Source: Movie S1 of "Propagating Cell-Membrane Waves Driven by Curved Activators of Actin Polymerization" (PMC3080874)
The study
The authors combine experiments on cultured mouse embryo fibroblasts (MEFs) with a theoretical model of membrane waves. They study circular dorsal ruffles (CDRs), actin-containing membrane structures on the upper surface of cells that are induced by growth factors, and ask which forces and proteins are involved in them.

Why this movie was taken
It compares CDRs with and without blebbistatin, a myosin II inhibitor. MEFs on gelatin were serum-starved for 2 h, pre-treated with vehicle (upper panel) or blebbistatin (lower panel, "Blebb"; 50 µM, 30 min), then given PDGF to induce CDRs. The methods mention MEFs from Eps8-null mice; the exact line filmed is not stated in the caption. Greyscale transmitted-light images (they look like phase contrast), with no fluorescent marker; 40X objective, 37°C. One frame every 5 s; the segment starts 10 min after PDGF and lasts 3.5 min. Scale bar 20 µm. Labels appear on the first frame but not the last.

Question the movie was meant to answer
How do dorsal ruffles behave over time in PDGF-treated cells, and does inhibiting myosin II make any difference to them?

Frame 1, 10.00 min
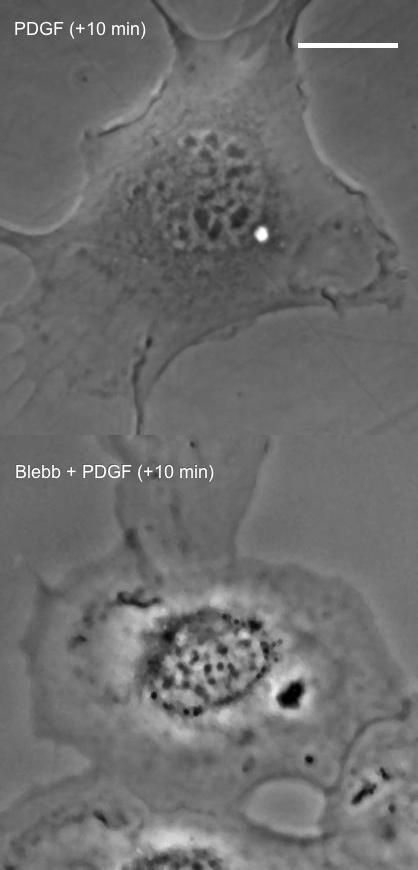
These fibroblasts are responding to PDGF, whose receptor signals through PI3K and Rac to drive Arp2/3-dependent actin assembly beneath the plasma membrane. In fibroblasts this is known to raise circular dorsal ruffles (CDRs): closed, actin-rich folds that typically expand over the upper surface, reverse before the cell edge, then shrink and collapse into macropinosomes (PMC5481797). Actin polymerisation pushes the membrane up, while membrane tension and perhaps myosin II contraction oppose or shape it. Blebbistatin blocks myosin II's force-producing step, so the lower panel asks whether ruffles need that contractility.

Ten minutes into stimulation, both conditions show candidate ruffles. The vehicle-treated cell has concave edges stretched between extensions, as expected of a contractile cell, and carries a faint, wavy loop in its thin lobe beside the nucleus, probably a CDR; the dark folds along its margins are more likely peripheral ruffles. The blebbistatin-treated cell is broadly spread and bears a short, dark, crinkled fold next to its nucleus, with fainter patches continuing around a paler area, perhaps an incomplete ring. One neighbour carries a line of similar dark patches. Myosin II inhibition therefore has not obviously prevented dorsal folding, but one frame cannot show whether these structures move, close or persist.

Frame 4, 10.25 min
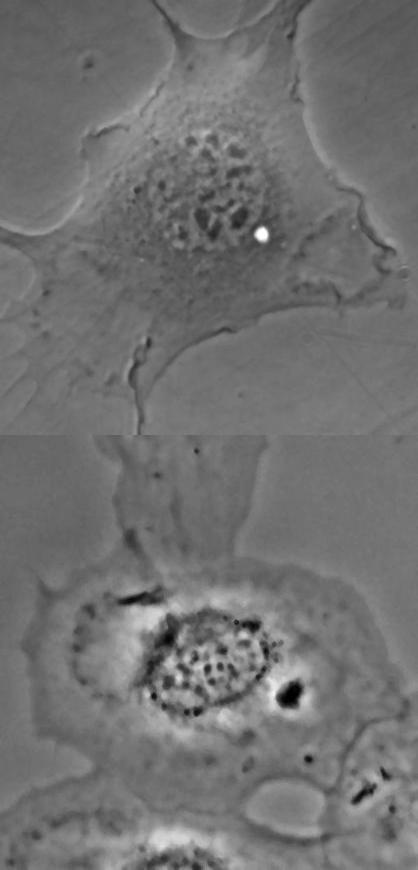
The blebbistatin-treated cell is remodelling its dorsal folds within seconds, so these are active ruffles rather than fixed creases. Beside the nucleus, the crinkled fold briefly opens into a small loop and then draws into a straighter, denser bar. Farther round, the scattered patches join into a more continuous, beaded arc that curves around the paler area. This strengthens the earlier reading of an incomplete ring, probably a CDR, though its nuclear side is still not visible as a fold. The arc also bows outward a little, so the area it encloses grows from roughly 115 to 135 µm². Branched actin assembling along the front and turning over behind it would explain this slow expansion, and it evidently continues with myosin II inhibited.

The vehicle-treated cell also reshapes its ruffles: the wavy line in its thin lobe becomes more distinct, and the nearby margin thickens into a longer fold. Across the nucleus, sparse dark beads become visible in another thin lobe, perhaps the start of a second dorsal ruffle. Fifteen seconds is too short to compare ruffle speed or lifetime between conditions.

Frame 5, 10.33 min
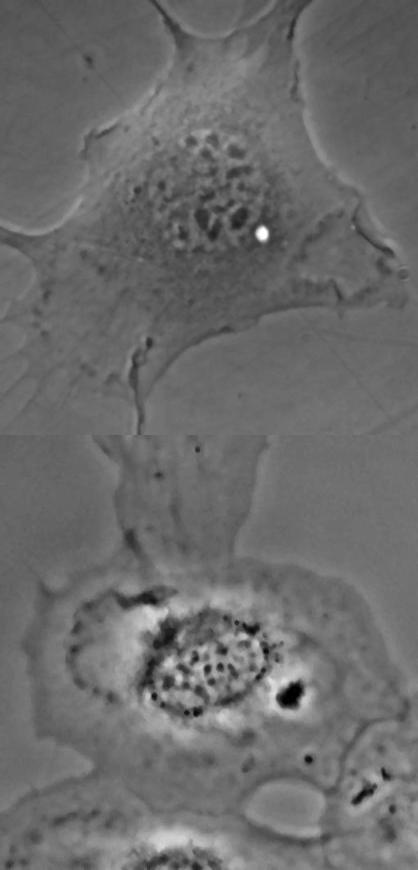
The blebbistatin-treated cell is joining its separate folds into one structure. In five seconds the dense bar beside the nucleus loosens into a broader, kinked fold, and its outer end now runs into the beaded arc. The arc's gaps partly fill in, and it can be followed farther round toward the nucleus. The bar and arc therefore look like parts of one dorsal ruffle, which strengthens the CDR reading, although the nuclear side remains unresolved. Probably, actin assembly is raising membrane in the weak stretches while the bar unfolds or leans over; a change in fold height or tilt alone could also alter its contrast. The front keeps moving outward, most where arc and bar meet, and the area inside it grows by about a tenth, so this ruffle is still expanding with myosin II inhibited.

The vehicle-treated cell keeps its wavy dorsal line in nearly the same place, while part of the adjacent marginal fold thins, probably flattening. Both cells therefore remodel on a seconds scale, with no clear difference in the pace of folding yet.

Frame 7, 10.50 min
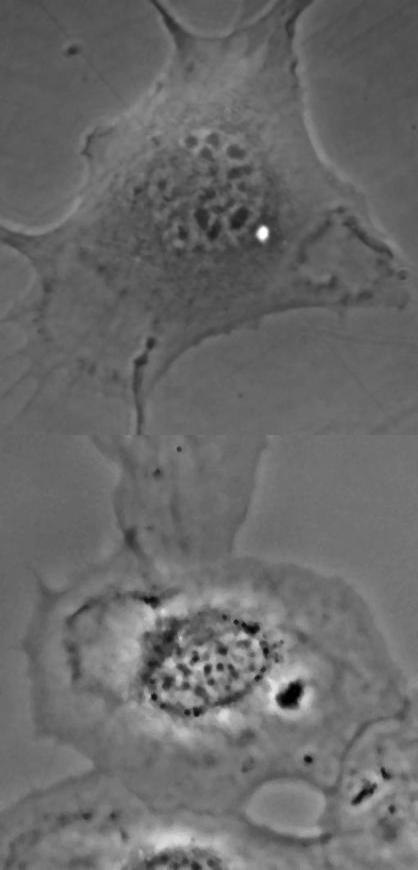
The vehicle-treated cell is organising its ruffle into a nearly closed ring. In the thin lobe, the fold along the margin extends toward the nucleus and now stands slightly inside the cell edge, meeting the wavy dorsal line around a paler patch. A short spur on the opposite side flattens as that side evens out. This makes a CDR much more likely, and the fold I first called peripheral now seems to be part of it. Actin assembly is probably spreading along the fold from already active stretches, although a tilting membrane sheet could also look like this.

The blebbistatin-treated cell redistributes its ruffle. The thick fold beside the nucleus collapses to a small knot within about five seconds, while the adjoining arc becomes a thin, continuous line and its far end fades. Ruffle loss and gain thus occur side by side with myosin II inhibited, suggesting local actin turnover. Its outward advance has almost stopped, with the arc now enclosing about a third more area than at 10.00 min; the vehicle ring, at about 200 µm², has kept its size.

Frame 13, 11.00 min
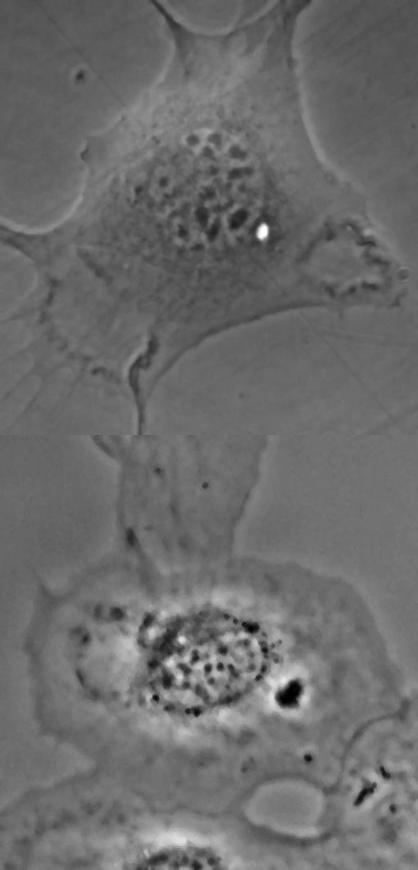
Both cells are now closing their CDRs, the first clear inward travel in this movie. In the blebbistatin-treated cell, the ring turns from expansion to contraction: the outer arc moves toward the nucleus over 30 s and the area it encloses shrinks by about a quarter, from roughly 155 to 120 µm². Its thin, continuous line breaks into dark beads midway, while the far side regains short folds and a small curled fold appears at the nuclear edge. The ruffle is therefore advancing while being rebuilt piecemeal, probably by actin assembling ahead or inside as older folds disassemble. Inward closure can evidently proceed under blebbistatin, so strong myosin II contraction is probably not essential, although residual activity is possible.

The vehicle-treated cell draws its ring away from the lobe's margin, and the ring also loses about a quarter of its area and becomes more scalloped, perhaps because membrane buckles as the circumference shortens. Across the nucleus, the beaded arc sharpens in the other thin lobe, probably a second, broader dorsal ruffle. Closure speeds are not yet clearly different.

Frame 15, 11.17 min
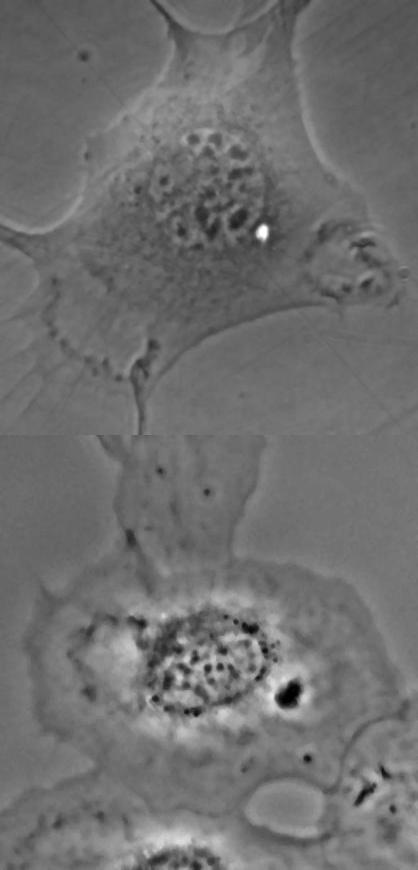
The vehicle-treated cell keeps closing its CDR while the blebbistatin-treated cell's ring pauses. In the vehicle-treated cell, the ring loses about a fifth of its area in ten seconds as its outer side breaks into short, thick folds that lean or move into the enclosed area, with bright edges suggesting taller, tilted membrane, while the nuclear side broadens and weakens. Across the nucleus, beads of the second arc join into a chain reaching the marginal fold, which strengthens its reading as a broad dorsal ruffle.

In the blebbistatin-treated cell, the curled fold at the nuclear edge opens into a hook and then joins the neighbouring patches as a nearly continuous band. The opposite side briefly forms a line running back to the nucleus, but five seconds later this has mostly faded. The outer arc hardly advances, so closure under blebbistatin is stepwise rather than a smooth tightening. Local actin assembly and disassembly probably shift the ruffle piecemeal, and both continue with myosin II inhibited.

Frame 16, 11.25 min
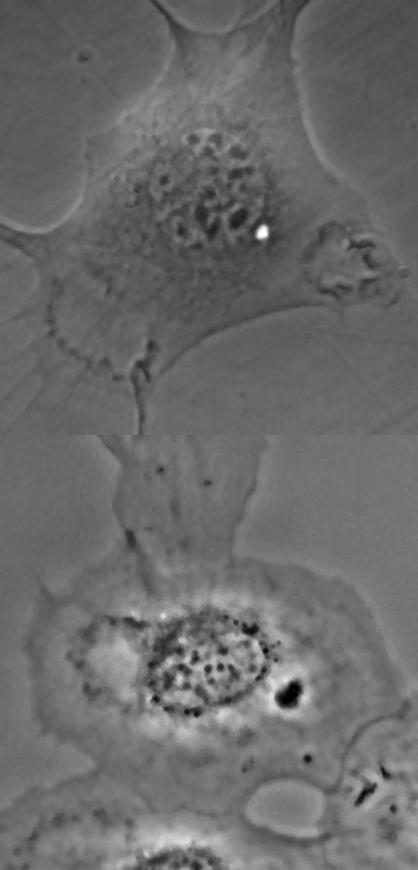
Both cells go on rebuilding their CDRs segment by segment, with only small net travel in these five seconds. In the blebbistatin-treated cell, the hook beside the nucleus mostly disappears while the fold it hung from lengthens into a flatter bar. The outer arc loses its thin line and becomes separate, blurred patches, but the diffuse patch on its far side sharpens into a short fold that bends inward. The enclosed area falls by perhaps a tenth, although the blurred patches make the edge uncertain. Loss and renewal at neighbouring sites fit local actin turnover, although folds tilting or flattening could contribute.

In the vehicle-treated cell, the thick folds on the ring's outer side thin into a sharp zigzag, and the lower ones link into a more continuous line. Their bright edges weaken, so the raised membrane is probably settling or leaning differently. The second arc across the nucleus barely changes. Fold remodelling is similarly quick with or without myosin II inhibition; one five-second step cannot compare closure rates.

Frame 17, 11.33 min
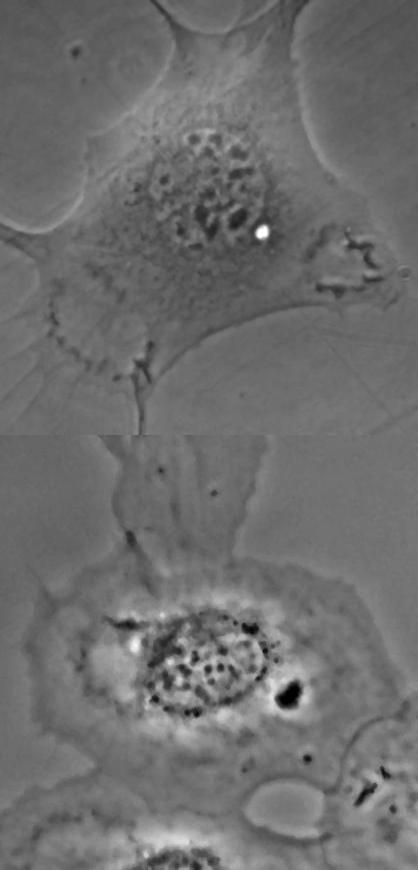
Both CDRs are now concentrating into part of their circumference, while the rest weakens. In the blebbistatin-treated cell, the fold beside the nucleus gathers into a longer, darker, tapered ridge, and the patches beneath it clear, leaving a bright spot. The spot may be light refracted by tall or tilted membrane; a fluid-filled pocket is possible, but one frame cannot establish macropinocytosis. Meanwhile the outer arc loses its patches nearest this ridge, keeping a short dark stretch midway, and the far-side fold blurs again. The enclosed area is unchanged over these five seconds.

The vehicle-treated cell thickens the ring's lower fold into a dense bar that joins the outer zigzag at a corner, while the nuclear side fades. Actin assembly is probably strengthening some sectors as others disassemble or flatten. This uneven remodelling, within five seconds, occurs with or without myosin II inhibition. The second arc holds its place.

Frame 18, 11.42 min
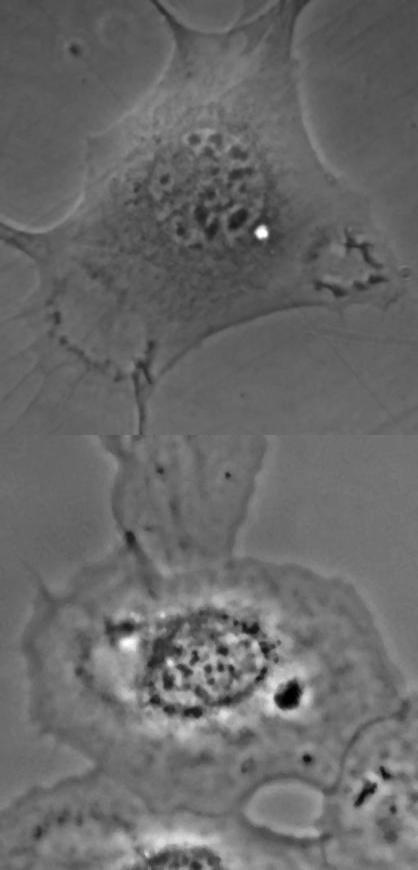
Concentration of each CDR into a few strong sectors proves short-lived, because both cells are already redistributing their folds. In the blebbistatin-treated cell, the tapered ridge beside the nucleus shortens into a blunt knot with a small branch at its outer end, while the outer arc regains a faint, more continuous curve around the far side toward the nucleus. With the ridge's outer tail withdrawn, the ring now encloses less area, by roughly a seventh, so closure moves on mainly at that corner. The bright spot under the knot persists and broadens. Its closeness to the fold still favours refraction by tall or tilted membrane, though a fluid-filled pocket remains possible.

A neighbouring treated cell sharpens a faint dorsal line into a row of dark beads, so ruffle remodelling under blebbistatin is not confined to one cell.

The vehicle-treated cell breaks the dense lower bar of its ring into shorter pieces and thins its outer zigzag, with only slight tightening. Probably actin assembly shifts between sectors within seconds in both conditions, with fold tilt contributing to the contrast.

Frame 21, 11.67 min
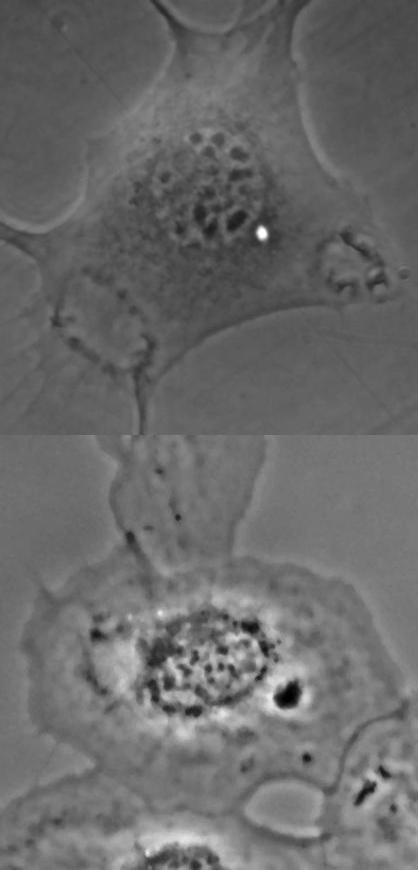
The vehicle-treated cell now completes its second dorsal ruffle: beads appear along the nuclear side of the broad arc until they outline an oval, and the outer side has edged about 1.4 µm toward the nucleus. The arc was therefore the stronger part of a second CDR, so one cell is carrying two at once. Its first ring becomes slightly more compact: the outer zigzag straightens into one thick fold, the lower side splits into two arched, bright-edged folds, and the nuclear side darkens again, consistent with actin rebuilding the weak sector.

In the blebbistatin-treated cell, closure continues. The outer arc breaks up, then re-forms nearer the nucleus as a thin, continuous line, and the enclosed area falls to about 70 µm², less than half of its 10.50 min size. Such contraction evidently goes on with myosin II inhibited. The knot's dark material shifts to its outer end while the bright spot fades, favouring refraction from a changing fold over a stable fluid pocket. The neighbour's beaded row also fades, probably by disassembling or flattening.

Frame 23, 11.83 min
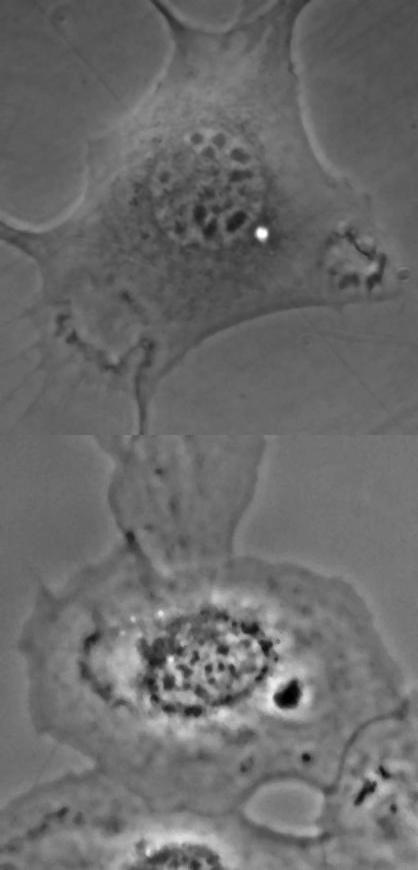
The blebbistatin-treated cell reverses a little of its ring's inward travel. Over ten seconds the outer arc beads up, then re-forms up to about 1 µm farther from the nucleus as a thicker, nearly continuous C, and the paler area widens by about a tenth. This regains only a fraction of the area already lost, so the ring as a whole has still contracted, with a local back-step. The knot becomes a slanted fold joining the arc and the patches leading from it to the nucleus fade. Where they stood, a small, round bright point appears, possibly a macropinosome, since such vesicles look like white spots in phase contrast (PMC5481797). Actin probably reassembled along the outer front, although a fold leaning outward could mimic some of the shift. A row of beads also reappears in the neighbouring treated cell.

The vehicle-treated cell loses much of its second ruffle's nuclear side, leaving a short bar, while the outer side thickens into curled folds; its complete oval was transient. The first ring gathers its outer fold and lower folds into a more continuous edge and loses about a fifth of its area. Patchy renewal is thus common to both conditions, but a reversal in one cell cannot be attributed to myosin II inhibition.

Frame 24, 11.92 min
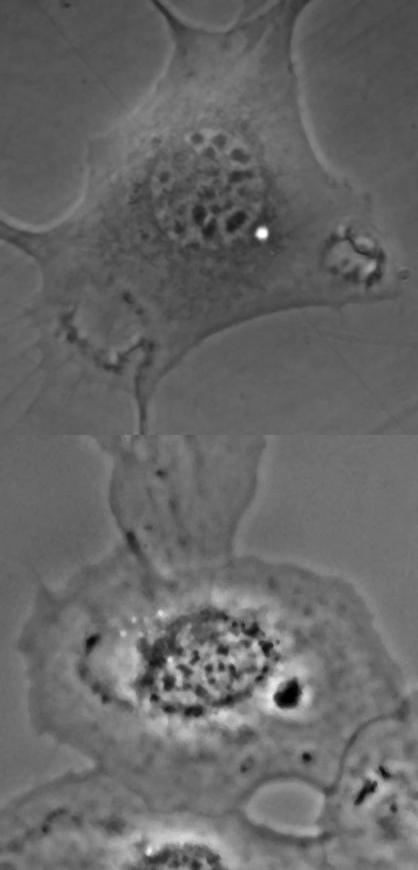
The blebbistatin-treated cell keeps its ring in place but loses ruffle along most of the outer front. Within five seconds the thick C breaks into faint, separate patches, while the slanted fold at one end condenses into a compact, very dark knot. The paler area stays about as wide, so the outward reversal has stopped without turning into renewed closure. Actin has probably disassembled along the arc, letting membrane flatten, while a locally supported fold stays raised; folding or tilting could also darken the knot without new actin.

The vehicle-treated cell instead consolidates its first CDR. The fragmented folds link into a rounder, more nearly closed rim around a brighter interior, probably because raised membrane now connects sectors that were patchy. Its second ruffle thins slightly along the outer side and keeps only traces on the nuclear side. The two cells are thus in different phases of patchy remodelling, which one interval cannot ascribe to myosin II inhibition.

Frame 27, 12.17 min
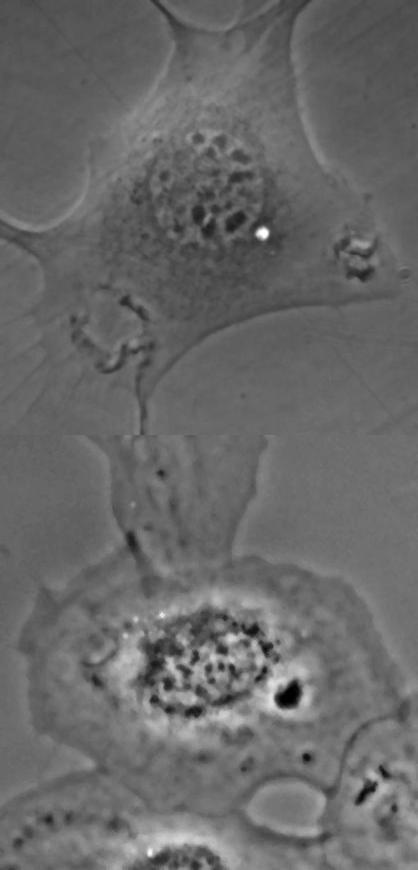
The vehicle-treated cell is now closing both of its CDRs. Over 15 s the first ring tightens from a rounded rim into a compact cluster of bright-edged folds with little open interior, probably because raised membrane is crowding together as the circumference shortens. Such closure can trap fluid by macropinocytosis, but no separate vesicle is visible. The second ruffle's outer side moves toward the nucleus while its nuclear side regains a thick fold, so a smaller, more complete ring re-forms. Its earlier loss of outline was temporary, not the ruffle's end.

The blebbistatin-treated cell first loses its dense knot, which loosens and then fades within ten seconds, so the knot was no more durable than the other folds. A thin curved fold then appears farther inside, cutting across the formerly enclosed area, and the paler region narrows. Actin has probably reassembled inward, although fold tilt may contribute. Inward movement thus resumes with myosin II inhibited, but this ring remains much more fragmentary than the vehicle cell's.

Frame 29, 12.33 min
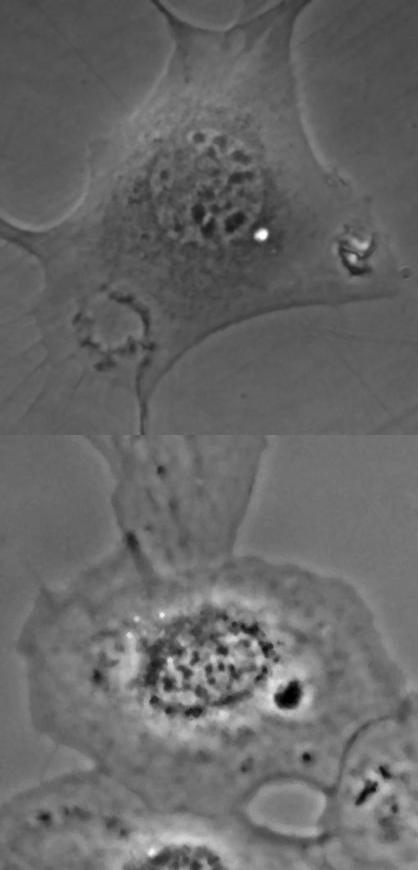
The blebbistatin-treated cell is losing its ring's outline. The thin inner fold breaks up within five seconds and is down to faint scraps by ten, while a separate small dark spot just outside it stays and darkens as it shifts slightly inward. The inner fold therefore did not become a lasting front. Probably actin disassembles faster than it is replaced over most of the ring and the membrane flattens there, which could be the ruffle dying out or another weak phase like those it has recovered from.

The vehicle-treated cell keeps both CDRs organised. The second ruffle's nuclear side links into a smooth, continuous arc. On the far side, a new, shorter fold bridges across inside the curled lower fold, which is left behind outside the ring and shrinks to fragments, so the ring becomes rounder and slightly smaller by rebuilding along an inner line. The first stays compact, its folds thickening into a dark, curved wall around a brighter core, probably tall membrane crowded together or leaning inward; no sealed vesicle can be distinguished. Ring integrity now differs between these two cells, but with one cell each and no earlier history, this cannot yet be assigned to myosin II inhibition.

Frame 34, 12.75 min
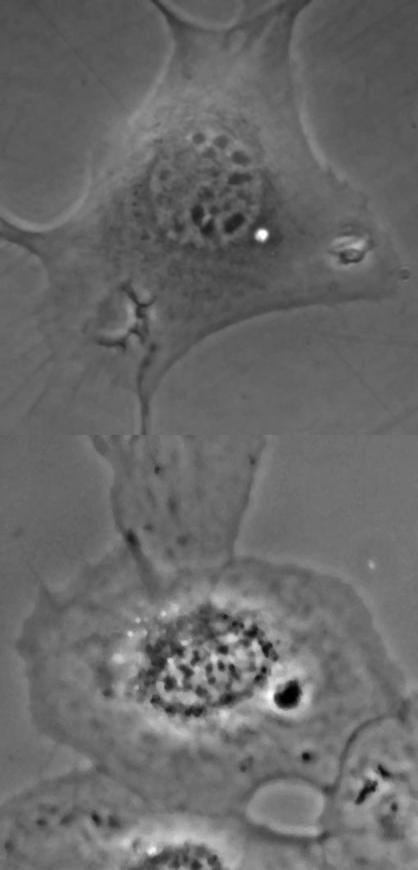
The vehicle-treated cell is collapsing both CDRs. Over 25 s, the second ruffle loses continuity on its outer side as the remaining folds move inward, leaving a small angular outline and then branched folds gathered on the nuclear side around a bright patch. The branches probably form as excess membrane buckles while the perimeter shortens. The first ring flattens into a narrow lens with a bright core as its thick dark wall thins, probably through actin disassembly after closure. Either could enclose fluid, but no separate vesicle is visible.

The blebbistatin-treated cell briefly rebuilds its ruffle: within ten seconds the scraps join into a curved fold around a small pale area beside the nucleus. This outline fades over the next 15 s, leaving a faint spot and scattered brightness. The earlier weak phase was therefore not yet the end, but the ruffle now appears close to it. Inward movement and disappearance proceed under both conditions, arguing against a strict need for myosin II contraction, although one cell each cannot exclude effects on speed or ring integrity.

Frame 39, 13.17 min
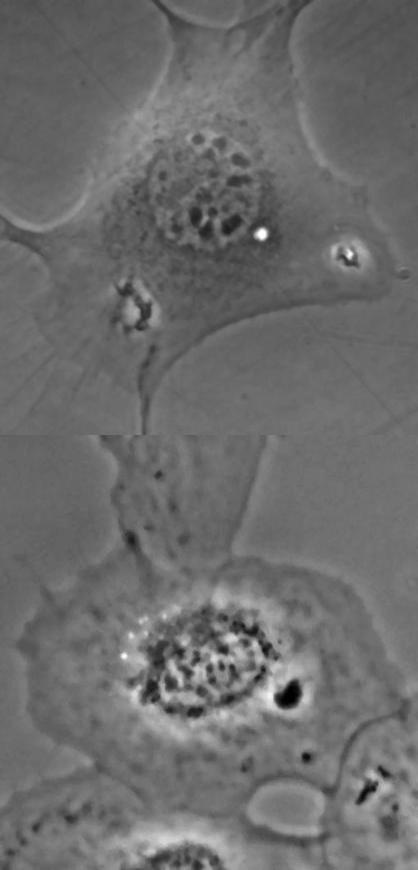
The dorsal ruffles are finishing in both cells, by different routes. The blebbistatin-treated cell loses its last recognisable outline: the faint dark spot goes within about ten seconds and no curved fold re-forms, leaving scraps at the nuclear edge. This longer absence supports true disappearance over another weak phase, probably as actin disassembles and the membrane flattens. The diffuse brightness at the site sharpens into a small round point that persists for at least ten seconds. It joins a row of similar points along the side of the nucleus where the ring has been withdrawing. Macropinosomes left by CDR collapse look like white spots in phase contrast in other fibroblasts (PMC5481797), so these are probably vesicles left by partial closures, although no fluid tracer proves it.

The vehicle-treated cell continues closing its second ruffle. The outlying lower fold is drawn in, and the branched folds compact into a crumpled cluster around a bright core. Its first ring shrinks from a lens to a small dark knot with a brilliant centre, suggesting tightly crowded membrane or a fluid pocket; neither is resolved. CDRs thus reach their end with or without myosin II inhibition, but two cells cannot settle whether the tighter collapse under vehicle depends on contractility.

